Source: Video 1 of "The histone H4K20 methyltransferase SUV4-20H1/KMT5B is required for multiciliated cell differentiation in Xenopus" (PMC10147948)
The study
The authors inject Xenopus embryos with antisense morpholinos that block production of the SUV4-20H1 and SUV4-20H2 enzymes, which add methyl groups to histone H4 lysine 20, and examine the larval epidermis. This skin carries multiciliated cells, whose beating cilia can move liquid over the surface.

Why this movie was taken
It is captioned as the control morphant, an embryo injected with a standard control morpholino; a companion movie shows the double knockdown. An aqueous dye is ejected close to the embryo surface to make liquid movement visible. The view is a colour image of whole animals on a blue background. Two unlabelled animals are in the field, a shorter, curved one above and a longer, straight one below; the caption mentions only one tadpole and does not say which, nor how the other was treated. The orange-brown material is probably the dye. Exact species, stage, frame interval and scale are not given.

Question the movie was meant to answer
Does dye released near the embryo move along the skin surface, and if so in what direction and how quickly?

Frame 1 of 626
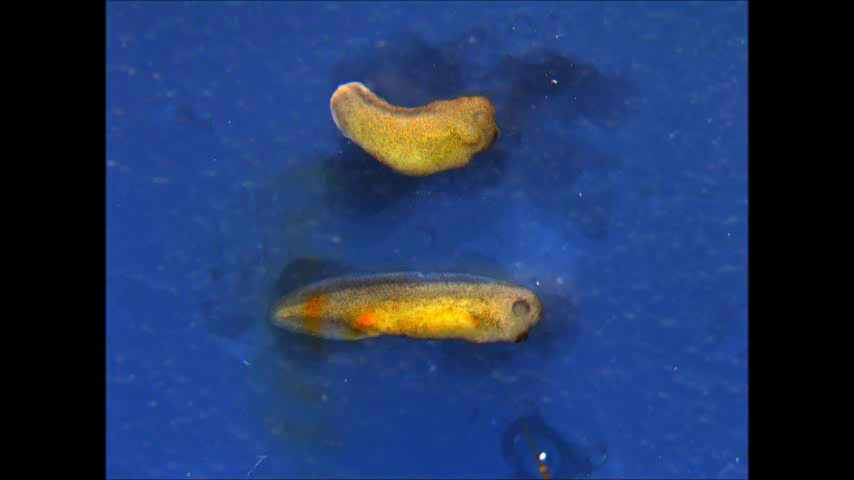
The larval epidermis of a Xenopus embryo is a mucus-covered, fluid-moving sheet in which multiciliated cells lie scattered among goblet cells, ionocytes and small secretory cells. In other work on this skin, each multiciliated cell carries hundreds of motile cilia, and their aligned strokes drive water from head to tail (PMC7616087). SUV4-20H1 and H2 act upstream, on chromatin: they add the second and third methyl groups to H4K20. The control morpholino should leave both enzymes, and therefore ciliary flow, intact. Cilia are far too small to see here, so dye must report their combined output.

Both animals lie on their sides with heads facing the same way. The lower one is elongated and nearly straight, with a distinct eye, a yolk-rich belly and a finned tail; the upper one is shorter, bent toward its back, and its eye is less distinct. The straight animal is probably the control and the bent one the double knockdown: the companion movie, titled as the double morphant, shows the same pair with dye released onto the bent animal, and poor eye formation is known from double morphants (PMC3561085).

Orange material crosses the lower animal's tail, with another patch near the rear of its belly, and faint haze lies around the tail; this is probably dye from an earlier release. A single frame gives no flow direction or speed, so ciliary transport remains untested.

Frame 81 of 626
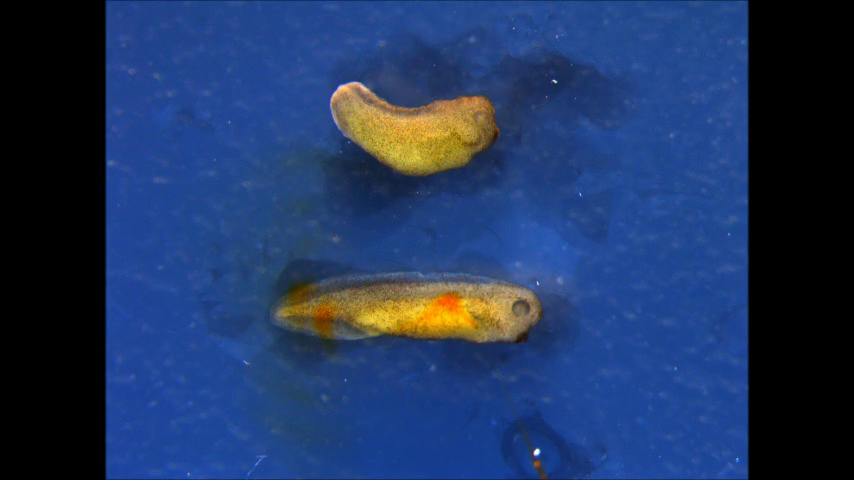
The skin of the straight animal is moving liquid from head to tail, as expected if its multiciliated cells beat with a shared, body-axis polarity. Its body stays still while dye from the rear belly passes onto the tail, losing about half its pace on the way, and the dye already on the tail approaches the tip and dorsal fin edge, partly spilling beyond the skin. Because the patches move, they are dye rather than skin pigment. Fresh dye appears just behind the head, first rises toward the back, probably along the line of ejection, then spreads backward across the flank in a fan. That turn onto the body axis suggests that the skin's own flow soon takes over from the ejection.

Faint haze dorsal to the tail also drifts, away from the back and at about a fifth of the fresh dye's pace. A broader current is therefore present, but it is too slow there and points the wrong way to explain the flank transport. The rear patch may slow on the tail because ciliary drive is weaker or because the dye has left the near-skin layer. Without a frame interval, absolute speed is unknown.

No dye visibly reaches the bent animal, so its cilia remain untested.

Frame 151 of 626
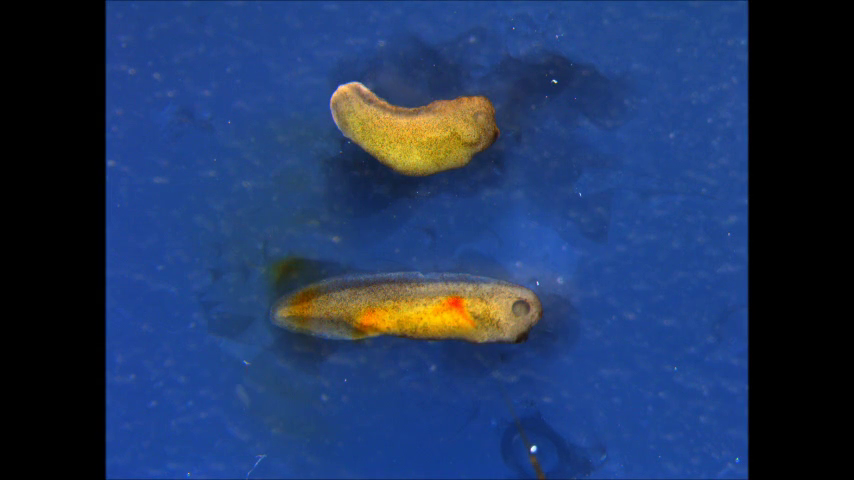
The straight animal's skin keeps a sustained tailward flow going, which strengthens the case for ciliary drive. The pulse that fanned over the flank travels about a third of a body length to the rear belly at a nearly even pace. Momentum from the ejection should fade quickly in water this close to a surface, so cilia along the route are probably renewing the push. A second pulse appears behind the head and starts along much the same path, as expected from a fixed beat direction.

The pulse stretches into an oblique band with its belly side nearer the tail, consistent with ciliary strokes that have a ventral component, although the initial spread could also contribute.

The older tail band advances several times more slowly and shifts toward the dorsal fin, while the dye ahead of it leaves the fin edge and keeps drifting dorsally at a similar pace. Tail flow therefore does not simply repeat the flank's pattern. Weaker ciliary drive on the tail is possible, and a current beyond the fin edge must be carrying the shed dye onward. The bent animal still receives no clear dye.

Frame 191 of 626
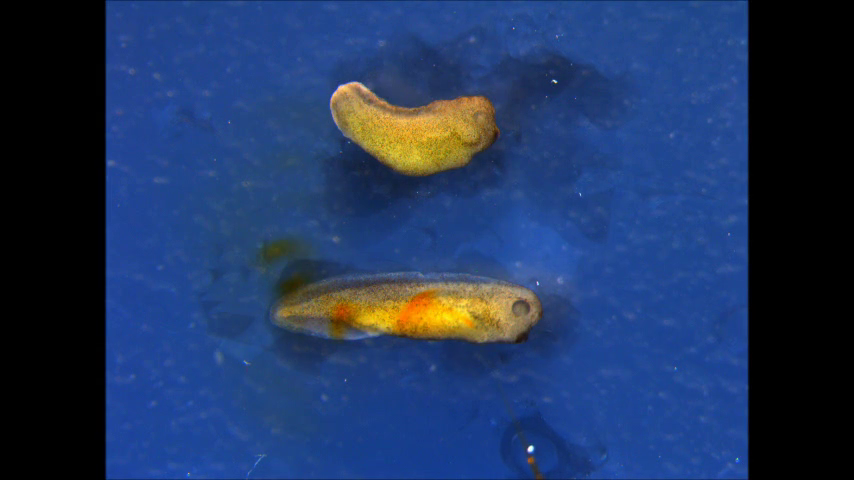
The straight animal's skin carries the second pulse along the same flank route as the first, so the flow path is reproducible. That pulse moves about a seventh of a body length toward the tail and becomes the same oblique band, its belly side leading. Skin just behind the head shows no comparable new release, so the movement does not depend on a visible fresh push, which favours cilia renewing the flow. The patches advance in shared steps, probably repeated video frames rather than beating pauses.

The first pulse reaches the tail base somewhat more slowly and extends onto the ventral fin. Farther back, the old tail band leaves the skin across the dorsal fin edge, while earlier dye drifts farther dorsally as a compact cloud, moving about as far as the band does. In open water ventral to the tail, a drifting particle travels tailward and dorsally about as far as the flank pulse. A broader current therefore sweeps past the tail toward the back and probably helps turn the tail dye dorsally. The straight animal's cilia could be driving that circulation, but an independent current in the dish is not excluded. The bent animal receives no clear dye.

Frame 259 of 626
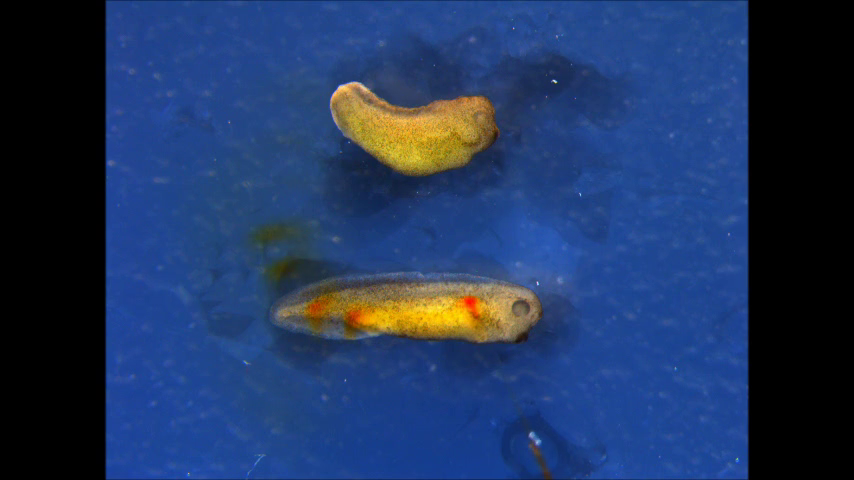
The straight animal's skin drives liquid at a speed that depends on body region. The second pulse covers nearly a quarter of a body length along the flank at a fairly steady pace, while the first moves less than half as far over the tail, so the gap between them roughly halves. Different flow conditions at each position explain this better than one current carrying everything along; the tail may have weaker ciliary drive, or its dye may ride higher above the cilia.

The second pulse also contracts toward the ventral flank near the tail base. This late shift strengthens the case for a ventral stroke component, although dilution of its dorsal part could contribute. On the tail, the first pulse instead edges dorsally, as the older band did.

Fresh dye appears behind the head late in the interval and starts backward, restarting the test. The shed clouds spread slowly beyond the fin and keep drifting dorsally, by about a sixteenth of a body length, so the water there is still moving; the older one fades slightly. The bent animal still receives no clear dye.

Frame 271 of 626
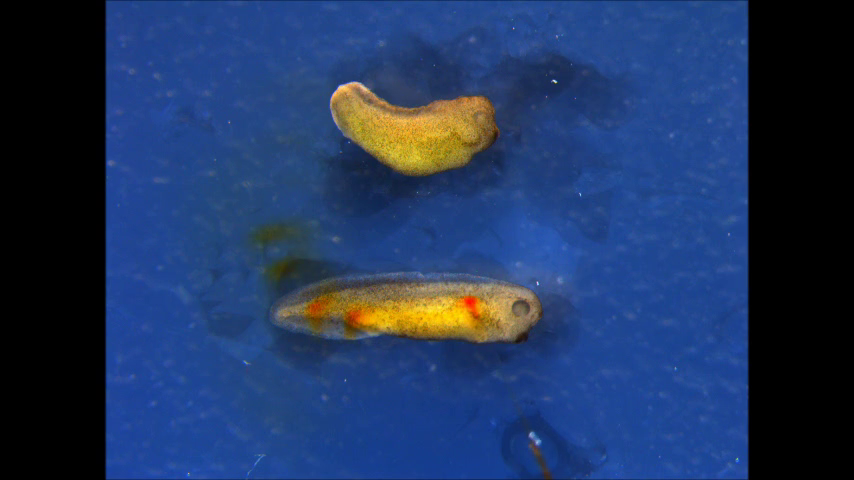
The straight animal's skin shows no visible change in fluid transport: the fresh pulse behind the head, the two older pulses on the tail and the shed clouds beyond the fin all keep their positions and outlines. The flank was carrying dye steadily just before, and a halt in ciliary beating would not by itself explain why clouds already separated from the skin stop drifting at the same moment. Repeated video frames are the likelier reason, so this interval says nothing about beat rate or flow speed. The bent animal still receives no clear dye.

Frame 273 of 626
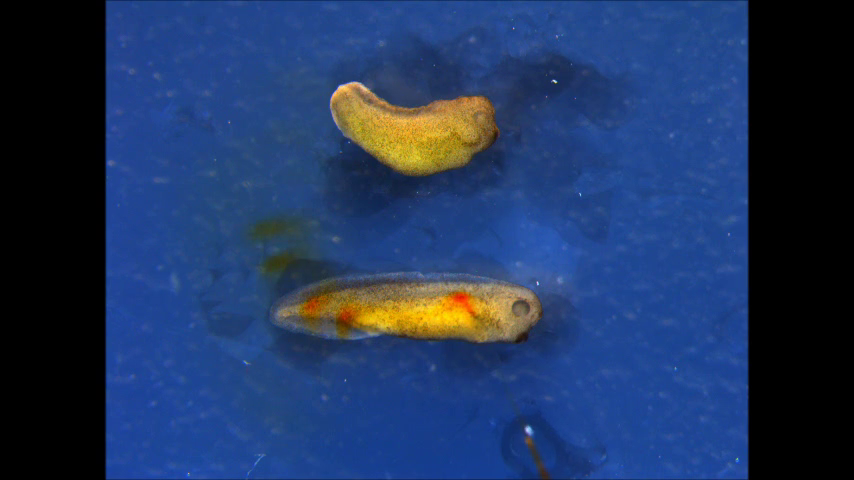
The straight animal's skin is still transporting liquid toward the tail. The dye patches and the shed clouds all move in one joint step, which supports the earlier reading that the standstill was repeated video frames and not a pause in ciliary beating.

The fresh pulse on the flank and the older one at the tail base each advance roughly a thirtieth of a body length, while the patch farther along the tail covers less than half of that. The match between the first two does not show that flow is equally brisk in both places, because the fresh pulse has only just been released and may not yet have reached full pace. The weaker transport farther along the tail is clear. The shed clouds shift mainly dorsally, with the current beyond the fin.

The fresh pulse also edges dorsally, as the earlier pulses did at the same age, but its belly side trails and it lacks their forward fan over the belly. Ejection probably still shapes it: the dye-filled pipette approaches from the belly side, and the faint thread pointing toward the body is probably its fine tip, so the jet would be aimed toward the back. One step is too short to judge the ventral stroke component. The bent animal still receives no clear dye.

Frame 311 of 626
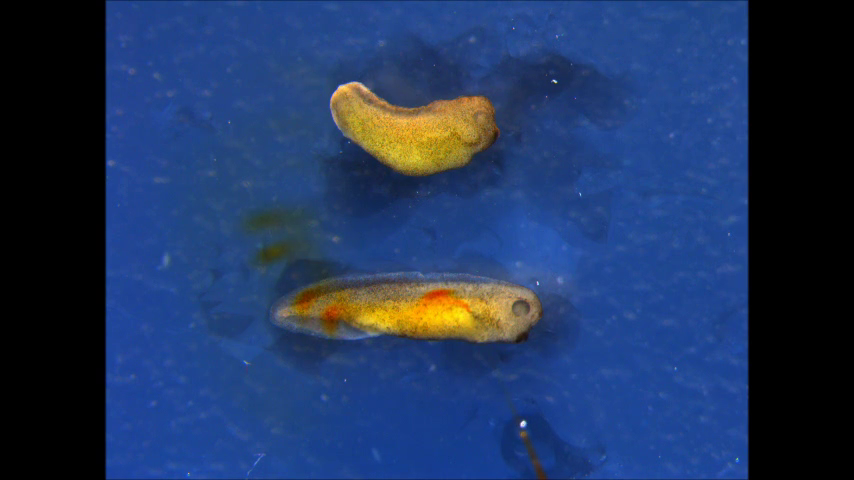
The straight animal's skin still carries liquid tailward, with the flow weakening as it reaches the tail. The fresh flank pulse advances about a tenth of a body length, the pulse now at the front of the tail roughly half that, and the patch farther back still less. Sparser or weaker ciliary drive on the tail, or dye riding higher above the cilia, could both explain this.

The fresh pulse lengthens along the upper flank with its belly side trailing, the opposite tilt to earlier pulses. Its release position and momentum probably help set that shape, so the ventral stroke component is less certain than the earlier bands suggested.

The rear tail patch turns dorsally and stretches into an oblique streak, as the older band did before leaving the fin, while the shed clouds drift dorsally and tailward. No clear dye reaches the bent animal.

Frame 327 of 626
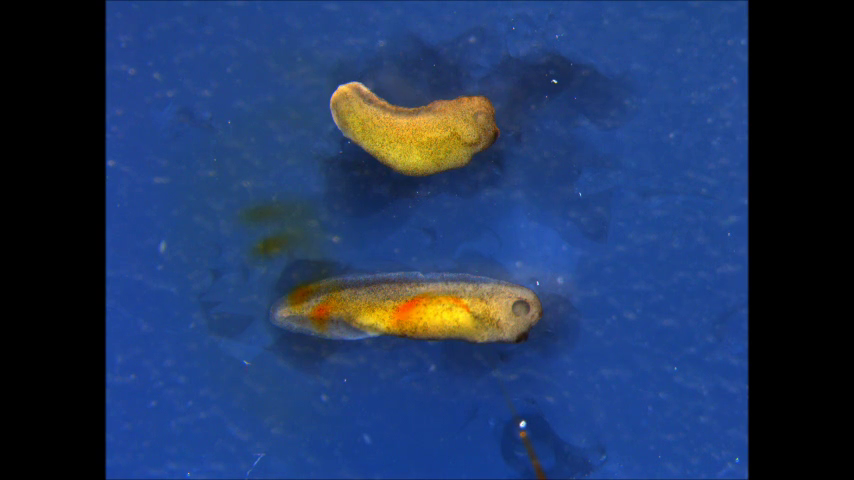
The straight animal's skin is now bending the fresh pulse toward the belly as it carries it tailward, as expected if the flank's cilia stroke backward and slightly ventrally. The pulse's front advances about a tenth of a body length and drops onto the yolk-rich flank, so the belly side now leads, as in the earlier pulses. That reversal of tilt suggests the opposite slant reflected its release, and it restores some of the confidence in a ventral component that the last note withdrew.

The pulse's trailing end hardly moves, so the dye is drawn into a streak. Liquid nearest the cilia probably travels faster than liquid higher up, although slow leakage from the dispenser could also feed the trailing end of the streak.

The front tail patch advances less than half as far as the flank front, the rear one less than a quarter, and both edge dorsally. The rear one reaches the dorsal fin margin and fades, while the shed clouds drift dorsally. The bent animal still receives no clear dye.

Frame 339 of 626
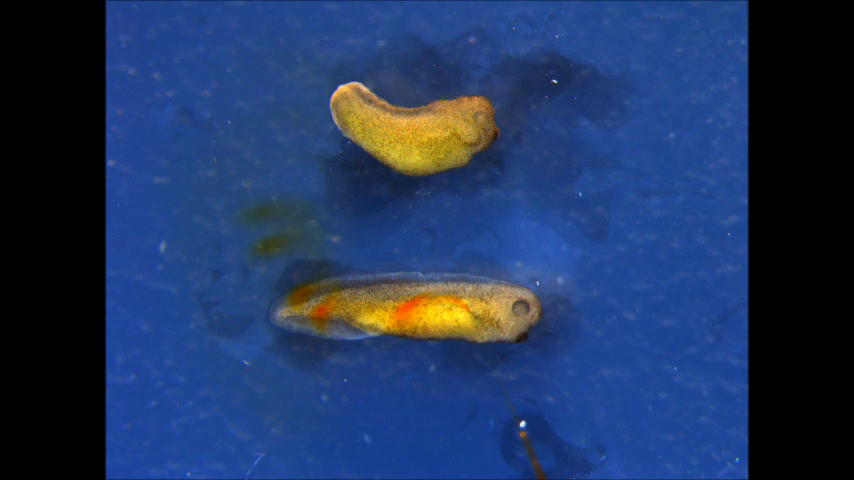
The straight animal's skin shows no measurable fluid transport over this interval: the streak on the flank, both tail patches and the shed clouds beyond the dorsal fin all keep their places and outlines. As in the earlier standstill, ciliary arrest is an unlikely cause. Stopping the multiciliated cells would slow the dye next to the skin, but should not at the same instant freeze clouds that have already left that current and were still drifting. Repeated video frames explain the shared halt better, so this stretch gives no information about beat rate, stroke direction or the weaker flow on the tail. It also cannot show whether the flank streak is being drawn out by faster liquid near the cilia or fed by leakage from the dispenser. The bent animal still receives no clear dye, so its cilia remain untested.

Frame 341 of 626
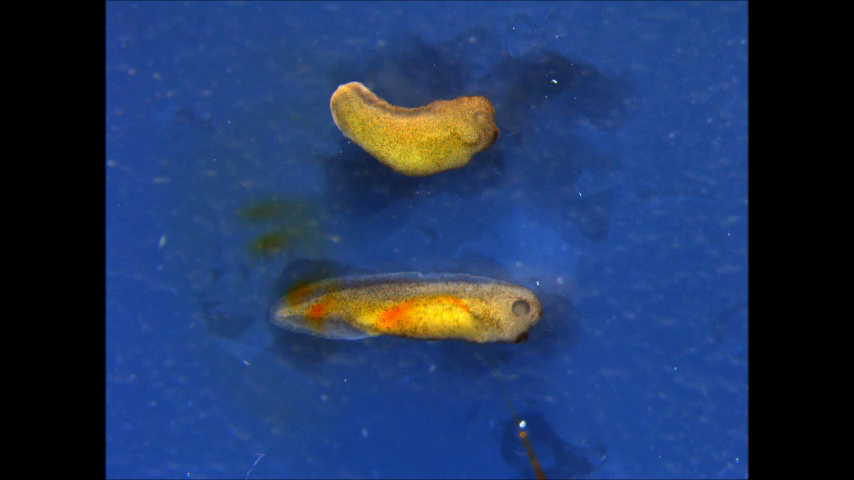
The straight animal's skin is still moving liquid tailward. The flank dye, both tail patches and the shed clouds move together in one step, again pointing to repeated frames and not ciliary arrest in the preceding standstill.

The leading part of the flank streak advances about a twentieth of a body length, dropping toward the belly by roughly a third of that distance. This fits a mainly backward, slightly ventral stroke. The streak's head-side end moves much less and its middle looks thinner, so the dye is probably being stretched, with faster liquid near the cilia drawing out its front. Leakage alone would not thin the middle, though it may still supply the trailing end.

The front tail patch moves only about a third as far, and the rear patch barely advances as it fades at the dorsal fin margin, so the weaker tail transport persists. The shed clouds drift slightly dorsally. The bent animal still receives no clear dye.

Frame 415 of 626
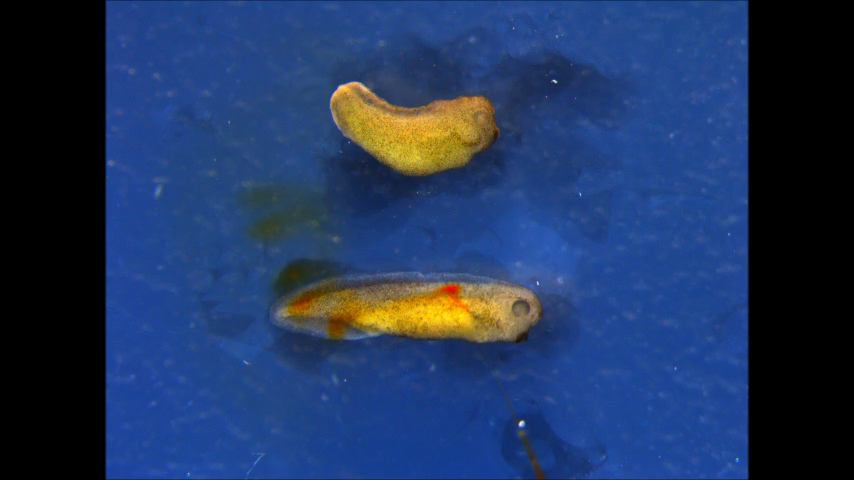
The straight animal's flank skin again carries liquid tailward and ventrally, and the current slows at the tail. The flank pulse travels about a fifth of a body length, keeps dropping toward the belly, and becomes an upright band over the ventral fin. Its pace falls by nearly half as it reaches the tail base. Because the same pulse slows where earlier ones did, the weaker flow belongs to that place; sparser ciliary drive or dye lifting off the skin could each cause it.

The front tail patch moves only about a third as far, edging dorsally into an oblique streak. The rear patch crosses the dorsal fin margin and becomes a third shed cloud, so the dorsal exit is reproducible.

A fourth pulse appears on the upper flank, still joined to a strand trailing toward the belly and head. This repeats the previous pulse's early slant, supporting release as its cause. At first it rises toward the back and moves tailward only slowly, so the ejection probably pushes dye dorsally and adds little to the tailward transport. The bent animal still receives no clear dye.

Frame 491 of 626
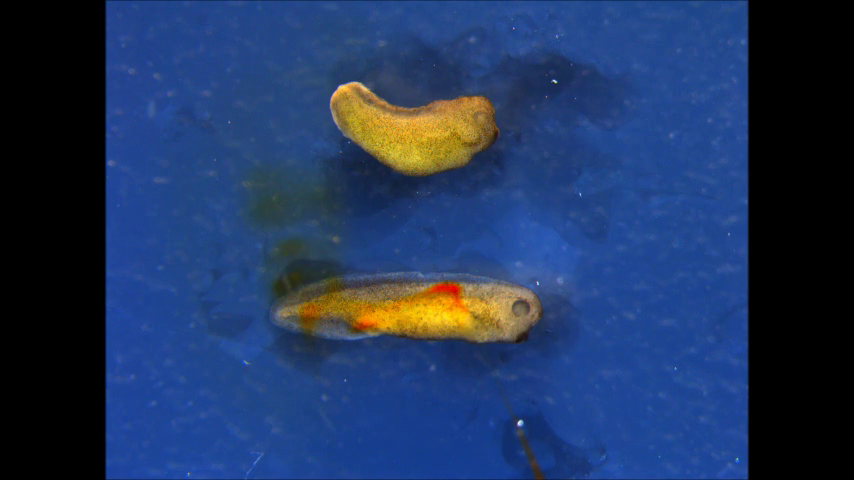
The straight animal's flank skin speeds the fourth pulse up after release, which argues for a drive along the skin. The pulse starts slowly on the upper flank, roughly doubles its pace while dropping across the yolk-rich flank, then slows near the tail base, covering about a third of a body length in all. Ejection momentum should only fade, so something on the route pushes the dye. It may sink into faster liquid near beating cilia, or move from a slower dorsal strip of skin into a faster mid-flank one; this flat view cannot show dye height. Its belly side comes to lead, repeating the third pulse's change of tilt and supporting a slightly ventral stroke.

Tail skin moves the third pulse only about a third as far and turns it from the ventral fin toward the dorsal side, while the patch ahead crosses the dorsal fin margin as another shed cloud. A drifting particle reaches the ventral fin edge, and one emerges past the dorsal fin shortly afterwards, possibly the same one. A ventral-to-dorsal current across the tail therefore probably helps bend the dye. The oldest clouds blur together by diffusion and mixing.

A fifth pulse appears behind the head with the same initial slant. The bent animal still receives no clear dye.

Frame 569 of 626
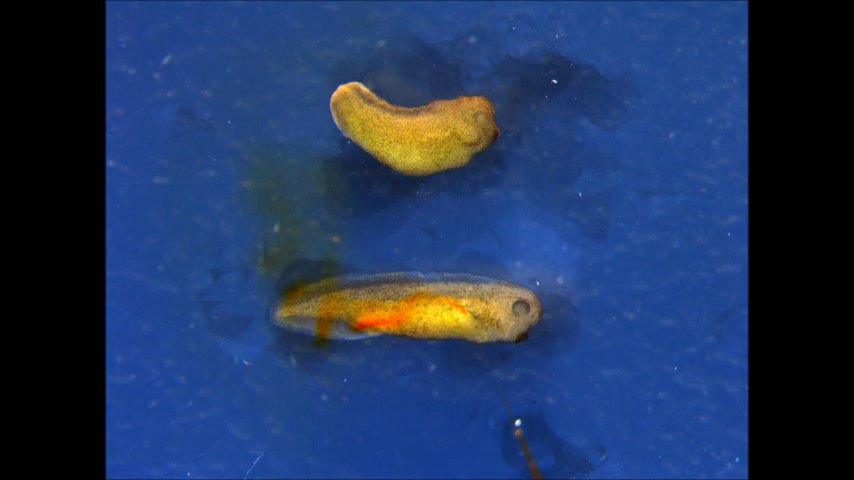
The straight animal's flank skin again picks up a slow-starting pulse and sweeps it tailward and ventrally. The fifth pulse barely moves at first, while the fourth is already advancing on the tail base, so this slow start is not just repeated frames. It then speeds up several-fold, its front covering about a quarter of a body length and dropping onto the rear belly while a thin strand lags behind. Every pulse has gained speed after release, and the two laid highest on the flank took longest. That makes leftover ejection momentum a poor explanation. Flow may be slower over the upper flank than the middle, or the dye may sink toward beating cilia.

Tail skin carries the fourth pulse about a sixth of a body length, slowing as it becomes an upright band. The band's lower end reaches past the ventral fin margin, so liquid probably leaves the tail ventrally as well as dorsally. The third pulse tilts into a streak toward the dorsal fin edge, as its predecessors did.

The shed clouds blur into a dilute column extending toward the bent animal, but no clear dye reaches its skin.

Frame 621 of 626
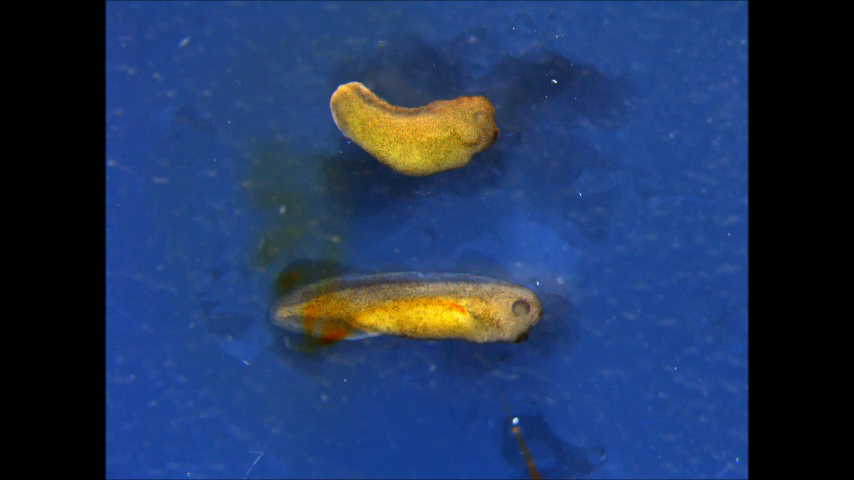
The straight animal's flank skin clears nearly all of the fifth pulse from the rear belly onto the tail base. The pulse travels roughly a seventh of a body length and gathers into a compact patch on the ventral fin, leaving only a faint strand on the upper flank. The fourth pulse, already on the tail, moves less than half as far, so the gap between them about halves. The fifth pulse slows step by step as it comes onto the tail, where earlier pulses also slowed. This repeats the regional drop in flow, whether from sparser ciliary drive or dye lifting off the skin.

The third pulse crosses the dorsal fin edge and joins the shed clouds. A particle among those clouds also drifts away from the fin, slowing with distance, so the water itself is moving dorsally there and the column is not just diffusing dye. Other debris ventral to the tail drifts tailward and dorsally, as part of a broader current passing the tail.

The bent animal still receives no clear dye, so its cilia remain untested.

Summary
In other work on this skin, multiciliated cells scattered through the epidermis beat along a shared body axis and push water toward the tail (PMC7616087). The straight animal's skin behaves this way throughout the movie, though single cilia cannot be seen. Dye already lies on its tail and rear belly at frame 1. Five pulses then appear behind the head: by frames 81, 151, 259, 415 and 491. Each first rises toward the back, probably along the line of ejection, gains speed over the next few steps, moves tailward while dropping toward the belly, and slows near the tail base. The fourth and fifth, laid highest on the flank, take longest to speed up (frames 415–491 and 491–569), so leftover ejection momentum is a poor explanation. On the tail, dye edges dorsally and leaves across the fin, feeding clouds that blur into a column by frame 621; some also spills ventrally (frame 569). Drifting debris shows a broader current passing the tail toward the back. The file shows a new picture only about every 14 frames, so the standstills at frames 259–271 and 327–339 are ordinary holds and say nothing about the cilia. The bent animal receives no clear dye.

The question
The movie answers this partly. Direction is clear for the straight animal: dye moves from head to tail along the skin, with a slight ventral drift on the flank and a dorsal turn on the tail. Frames 81–151, 191–259, 311–415 and 415–491 show it. Speed is only relative. At full pace a flank pulse covers about a twentieth of a body length per new picture, or a quarter to a third in roughly 70 frames, while tail dye usually goes a quarter to a half as far. Without a true frame interval or scale, no absolute speed follows. Ciliary drive is inferred; the flank's ventral drift runs against the dorsally directed outer current, so that current alone does not explain it. The companion double-morphant movie shows the same pair with dye released onto the bent animal, so the straight one is probably the control. There the dye's tailward edge advances only about a tenth of the straight animal's length in 800 frames, more than ten times slower per new picture than here, if the pictures are equally spaced in time.

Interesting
1. Flow weakens at the tail base in pulse after pulse. Multiciliated cells may be sparser or weaker there, or dye may lift off the skin. I am confident of the slowing, not of its cause. Acetylated tubulin staining and tracking of beads at known heights on flank and tail would separate these.

2. Tail dye repeatedly exits across the dorsal fin, and debris in open water near the tail drifts the same way, in places as fast as the flank dye (frames 151–191). The straight animal may drive a circulation around itself, or an independent current in the dish may turn the tail dye. The bent animal is an unlikely pump, because dye on its own skin barely moves in the companion movie. The exit and the wider current are well supported; their driver is a guess. Repeating the test with the straight animal alone, before and after its cilia are removed, would show what drives them.

3. Dye starts slowly high on the flank and speeds up lower down. Flow may differ between dorsal and middle flank, or dye may sink toward the cilia. The acceleration is well supported; its cause is not. A side view, or dye laid at several heights along the flank, would decide.

